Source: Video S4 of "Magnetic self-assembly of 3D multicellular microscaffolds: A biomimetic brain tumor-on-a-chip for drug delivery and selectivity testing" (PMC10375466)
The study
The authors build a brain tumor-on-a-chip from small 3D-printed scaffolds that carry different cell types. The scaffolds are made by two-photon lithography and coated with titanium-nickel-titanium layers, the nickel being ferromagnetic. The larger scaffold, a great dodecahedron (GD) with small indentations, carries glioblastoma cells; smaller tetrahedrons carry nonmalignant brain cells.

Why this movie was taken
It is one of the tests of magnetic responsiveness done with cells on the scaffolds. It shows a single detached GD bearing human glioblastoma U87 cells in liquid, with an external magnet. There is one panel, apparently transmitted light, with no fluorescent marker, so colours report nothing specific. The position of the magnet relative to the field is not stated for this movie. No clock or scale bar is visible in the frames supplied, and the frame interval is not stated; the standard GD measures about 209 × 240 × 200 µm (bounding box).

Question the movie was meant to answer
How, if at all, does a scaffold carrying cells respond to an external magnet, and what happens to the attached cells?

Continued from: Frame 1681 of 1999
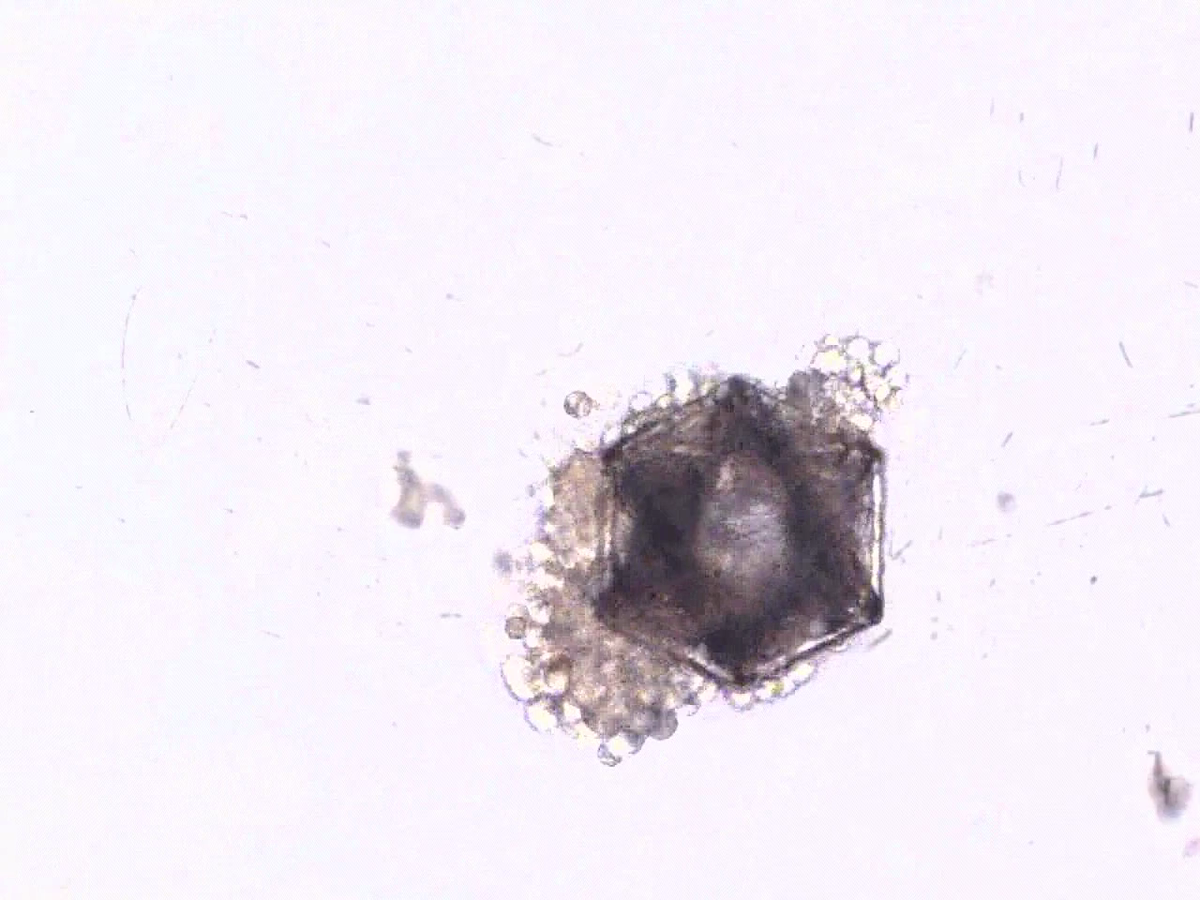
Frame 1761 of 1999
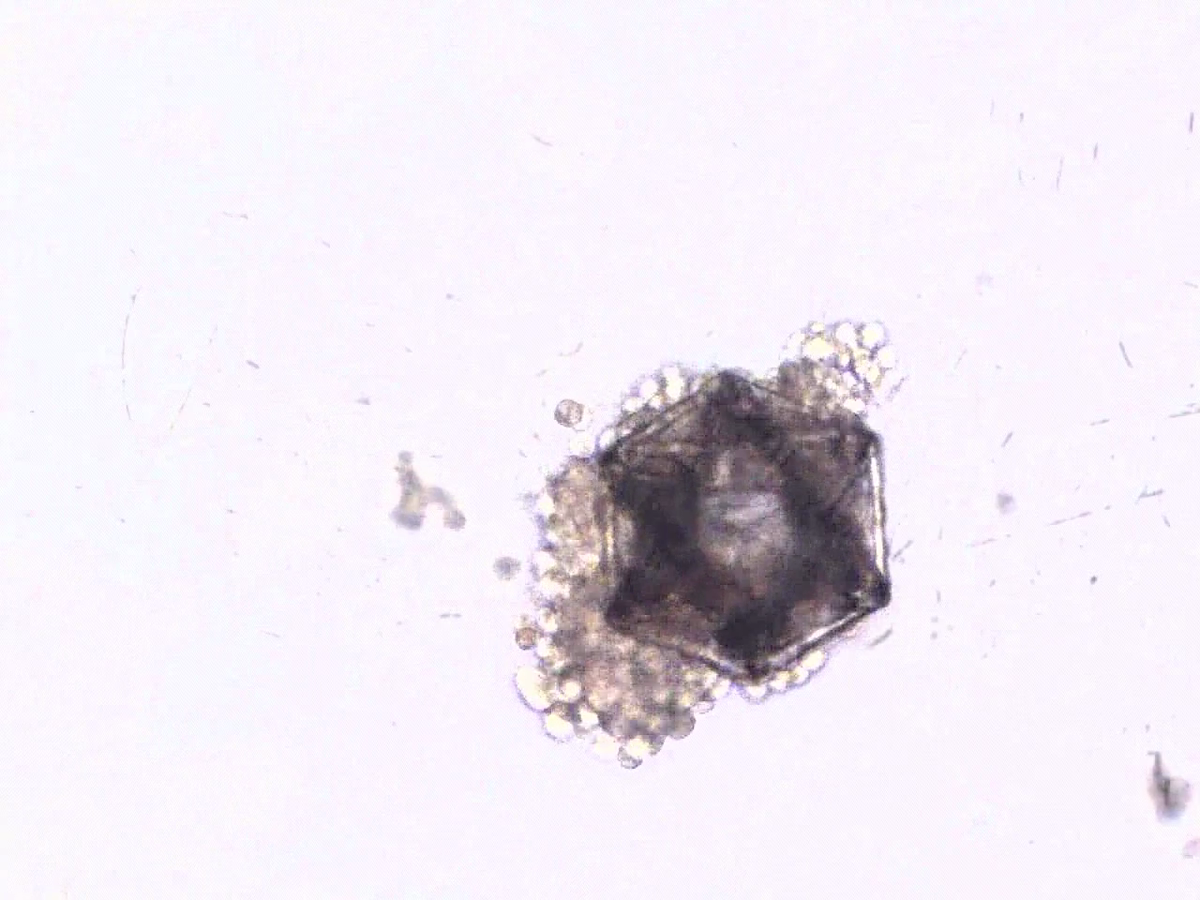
The cell-laden scaffold completes the counterclockwise swing, by 4° and then only 0.5° between successive images. The swing therefore reaches about 16°, the largest so far, and carries the scaffold slightly past its starting heading; the centre moves about 5 µm here. The shrinking steps again suggest an overdamped approach to a heading set by the field, rather than separate frictional slips. The outline stays a flat, undistorted hexagon: it looks more or less upright only because it has turned, so no tilt needs to be invoked.

The U87 mass, its tip, the opposite cluster and the edge rows follow almost as a rigid body, without visible loss, and the dark round cell falls only about 1 µm short. The outlying round cell moves slightly farther than a rigid cargo would and recovers 1-2 µm of its lag as the scaffold slows, which again favours a flexible link over fluid entrainment. The separate clumps move about 1 µm. The blurred body shifts about 4 µm with the withdrawing mass, well short of a rigid path, so it is coupled only weakly, probably through the fluid between them.

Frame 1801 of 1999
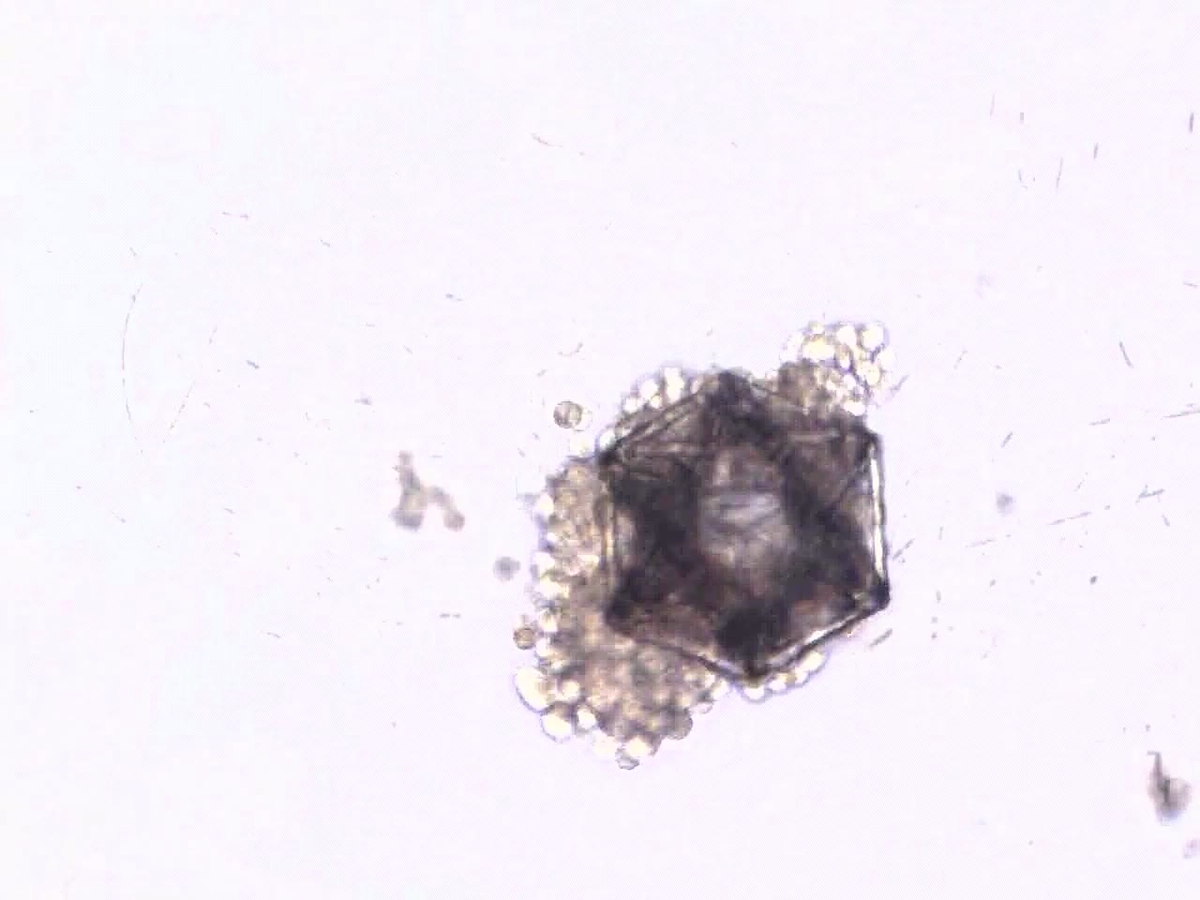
The cell-laden scaffold now holds the pose it reached at the end of its largest counterclockwise swing: between the two images it turns by only about 0.1° and shifts by less than 1 µm. With the last step of that swing already down to half a degree, this looks like the end of a settling approach. Torque on the nickel is therefore either balanced or no longer changing, probably because the magnet has paused; the frames cannot separate these.

The U87 mass, opposite cluster and edge rows shed no cells after the swing, so there is no sign of delayed bond failure. With the scaffold still, the outlying round cell creeps about 1 µm back toward its usual place beside the flank. A stretched elastic link, probably through the pale refractile cell it touches, would recoil in this way, whereas fluid entrainment should have ended with the turn. The movement is small, so the link remains an inference.

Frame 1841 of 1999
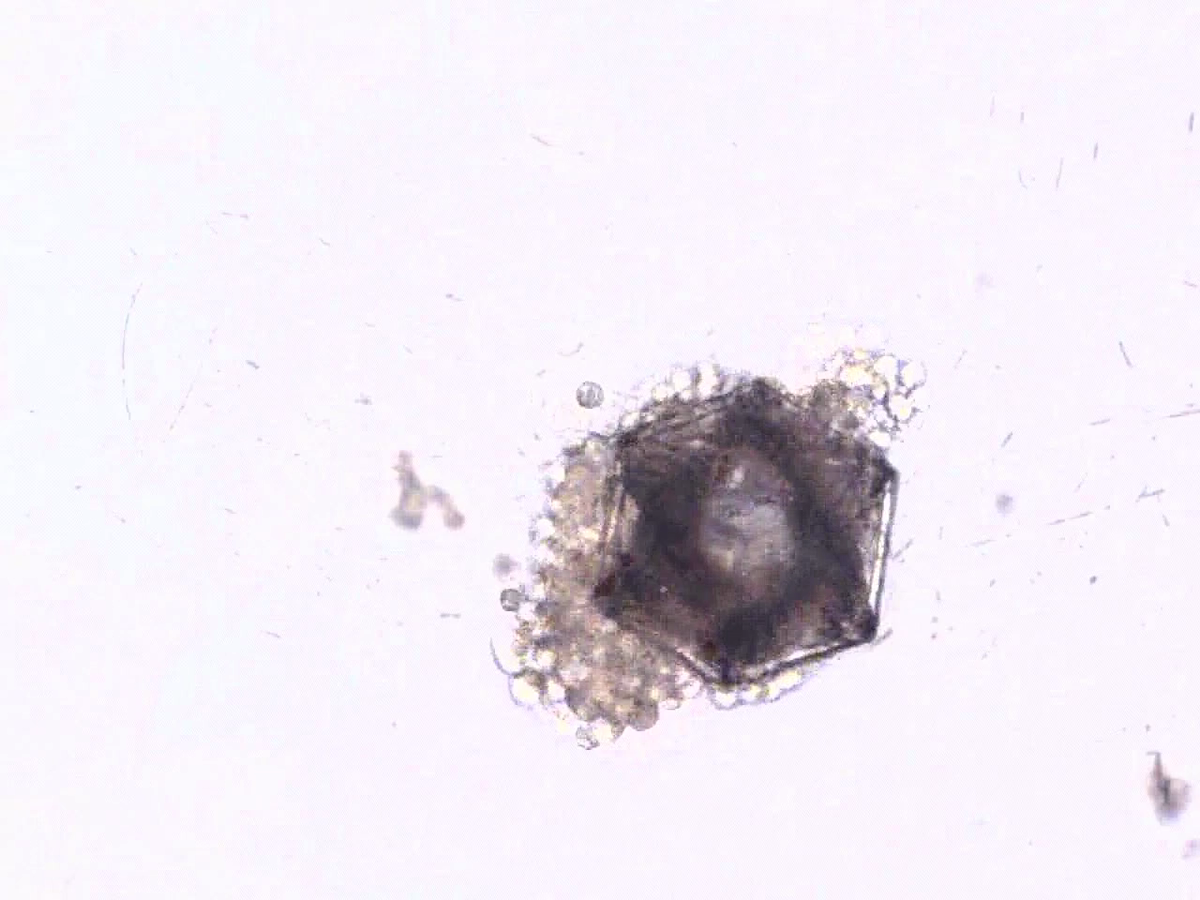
The cell-laden scaffold reverses once more, turning about 11.5° clockwise in a single image interval and undoing most of its largest counterclockwise swing. Its far corners travel about 30 µm while the body shifts about 6 µm, so twisting still outweighs towing. The pivot lies nearer the scaffold's centre than in most other large swings, as if the contact on the side of the large U87 mass had slipped by several micrometres this time. A reversal so soon after a hold again fits changing torque on the nickel, probably from a moved magnet, and shows that the previous pose was not a permanent jam against the floor. The facets rotate without foreshortening, so there is no sign of tilt.

The U87 mass and its tip keep their rigid path, and the dark round cell, opposite cluster and edge rows also follow without visible loss, so their adhesions survive another reversal. The outlying round cell covers about three-quarters of its rigid path, and its lag of 7-8 µm across this turn is the largest yet, as expected of a soft link stretched by the largest single step. The blurred body and separate clumps move about 1 µm or less, arguing against bulk flow.

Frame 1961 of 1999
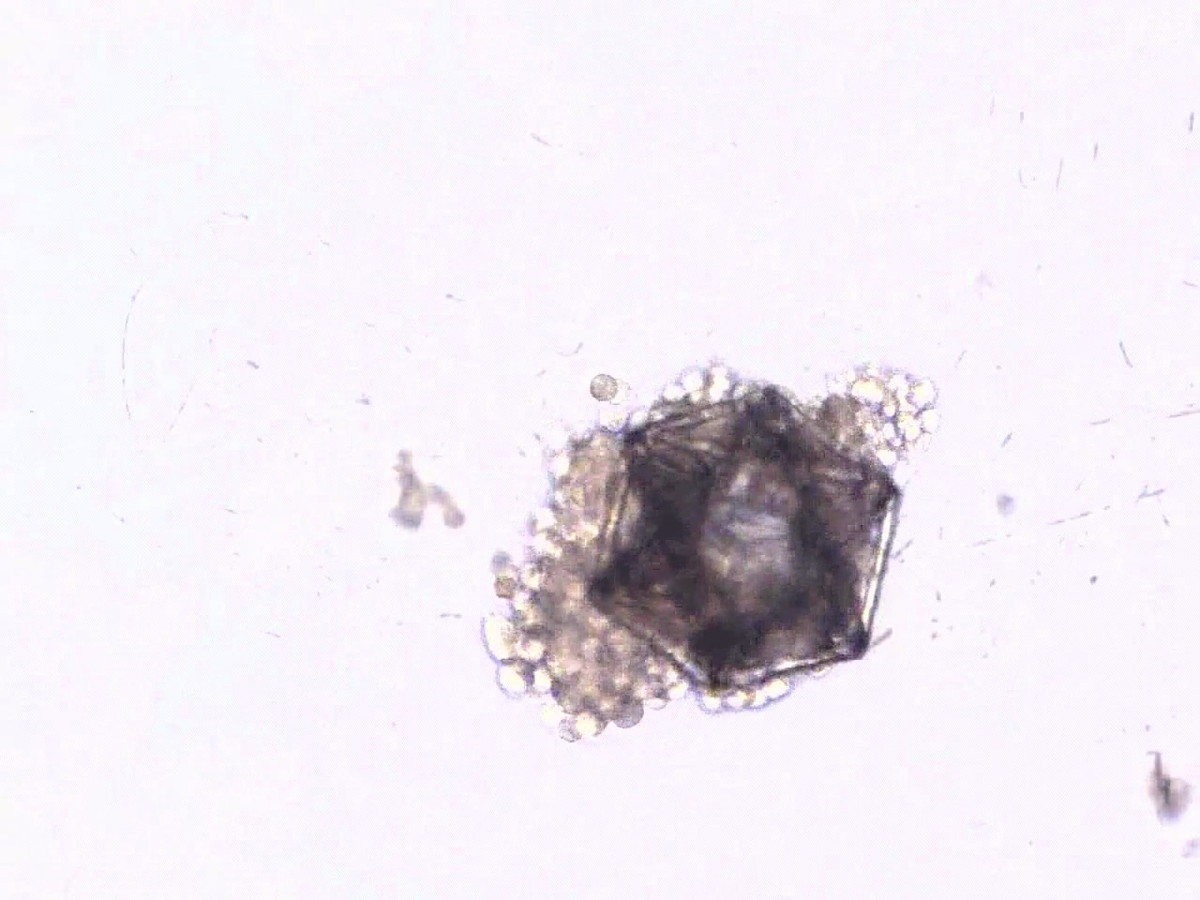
The cell-laden scaffold continues clockwise by about 4.6° in shrinking amounts, 2.9°, 0.9° and 0.8°, approaching rest. The centre travels about 5 µm. With the previous turn, this swing reaches about 16° and undoes the whole counterclockwise one, so torque on the nickel, probably from a moved magnet, turns the scaffold both ways over a similar range. The fading increments fit a viscous approach to a heading set by the field; the images give no sign of pauses between them.

The U87 mass, its tip, the opposite cluster, edge rows and dark round cell keep close to their rigid paths. No visible loss has followed the repeated reversals, so the adhesions tolerate this drag, though viability remains unread. The outlying round cell moves about 30% farther than a rigid cargo would, recovering 2-3 µm of the lag left by the fast turn. This is clear elastic-looking catch-up and favours a flexible link over entrainment. The mass margin and its dark cell close on the blurred body, which moves 3-4 µm in the same general direction, so it is gently pushed or dragged rather than stuck. The separate clumps stay still, again arguing against bulk flow.

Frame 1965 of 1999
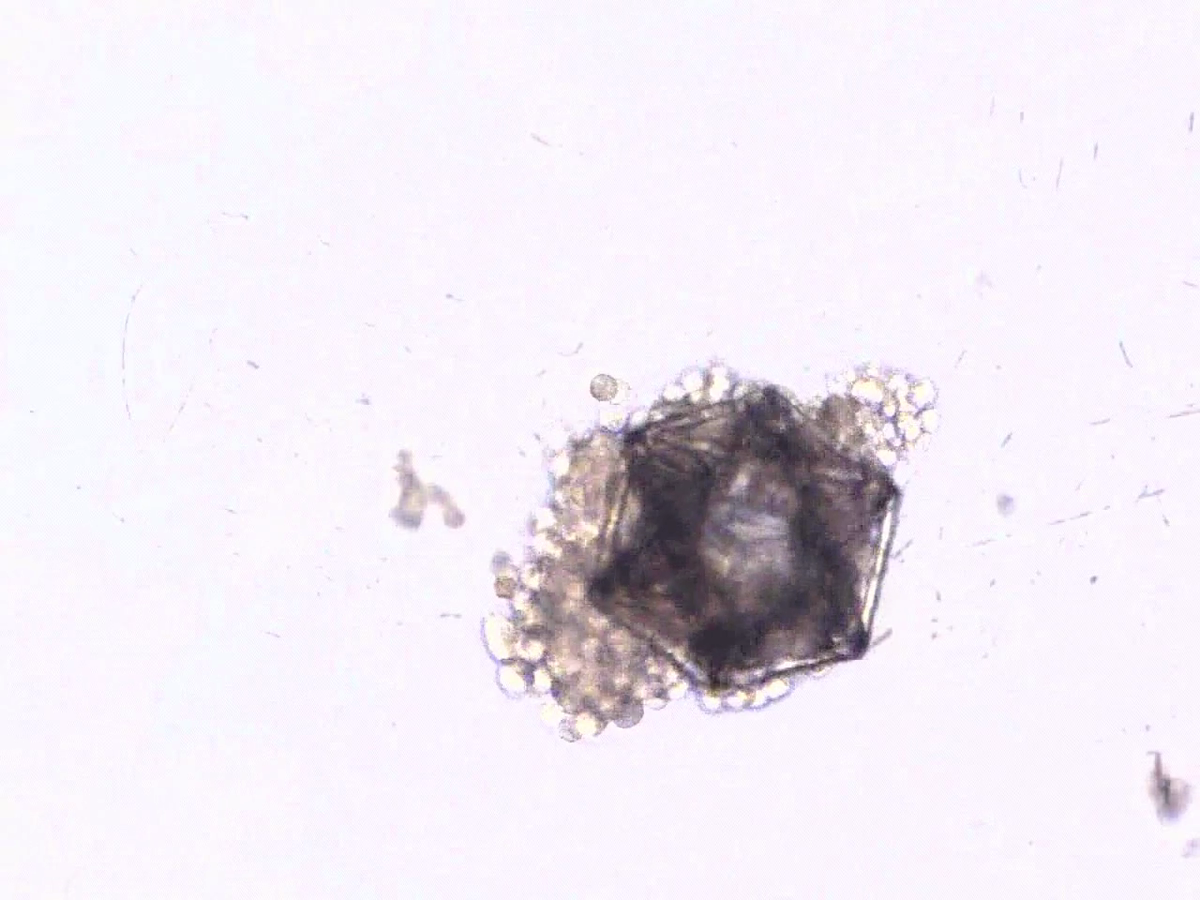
No new state of the cell-laden scaffold is recorded here: these four frames show one repeated image of the pose reached late in the last clockwise swing. They therefore cannot tell whether the turn has finished, whether torque on the nickel is balanced or absent, or whether the slow settling goes on.

The U87 mass, its tip, the opposite cluster, the edge rows and the dark round cell are all still in place in this pose after the whole series of reversals, which is what the image does support. The outlying round cell sits close to its original place beside the flank. Whether it is still creeping back, as a soft link would predict, or has stopped cannot be judged without another image.

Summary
The U87 cells ride as passive cargo: any magnetic force acts on the scaffold's nickel and reaches them through cell-scaffold and cell-cell adhesions. The movie holds only 50 distinct images, each shown for 40 frames, and their real spacing is unknown. The scaffold rested until frame 169, then turned about 13° clockwise by frame 365. A shift of about 9 µm at frame 401 was shared with separate clumps, so it was probably a nudge to the dish. The scaffold then swung back and forth: about 7° counterclockwise (from 441), 10° clockwise (by 801), 15° counterclockwise (by 1001), 11° clockwise (by 1201), 12° counterclockwise (by 1401), 14° clockwise (by 1601), 16° counterclockwise (by 1761) and 16° clockwise (by 1961). Each swing began fast and ended in shrinking steps, as expected of a viscous body settling toward a heading set by a field. It turned flat, without tilting, usually about a point some 50 µm off centre, toward the large U87 mass. The mass, opposite cluster and edge rows followed almost rigidly, without visible cell loss.

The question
The movie answers this partly. The cell-bearing scaffold turns repeatedly in both directions, while separate clumps move only a micrometre or two per swing (compare frames 365, 1681 and 1965). The nearest clump slowly drifts and changes shape, so it is not wholly stuck and should have shown a strong current. This fits magnetic torque on the nickel better than bulk flow. The supplement titles this movie the rotation of a cell-bearing scaffold, but the magnet is never visible, its movements are unknown and no uncoated scaffold is shown, so magnetic causation is inferred. Apart from the shared nudge, the scaffold makes no sustained journey; in the companion Video S5 another cell-bearing scaffold travels more than two body widths with almost no turn. The attached cells stay on: frames 1 and 1965 show the same mass and clusters. Cells hidden in the indentations, their viability and the force they bore cannot be read.

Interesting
1. A round cell off the upper flank lags several micrometres in every fast turn, on either side, then creeps back when the scaffold slows (frames 441-561, 1841-1961). It overlaps a pale refractile cell that adjoins the cells on the scaffold edge. A soft chain of cell-cell contacts probably pulls it, since fluid entrainment alone should not recover the lag. Membrane and N-cadherin staining, or a free bead at the same distance, would test this.

2. The U87 cells are piled thickly on one flank and sparse elsewhere, and the scaffold usually pivots toward that flank. Added drag or floor contact from the mass could anchor that side, but a floor contact of the scaffold itself would do the same. Uneven seeding, or stronger cell-cell than cell-scaffold adhesion, could explain the pile. Turning evenly and unevenly loaded scaffolds, and imaging from seeding onward, would separate these.

3. Marginal cells stay round throughout, and a few look darker than their refractile neighbours. They may be poorly spread, recently disturbed or dying, though depth and focus also alter contrast. Confidence is low for any physiological cause. Live/dead and actin staining before and after detachment and magnet exposure would test it.

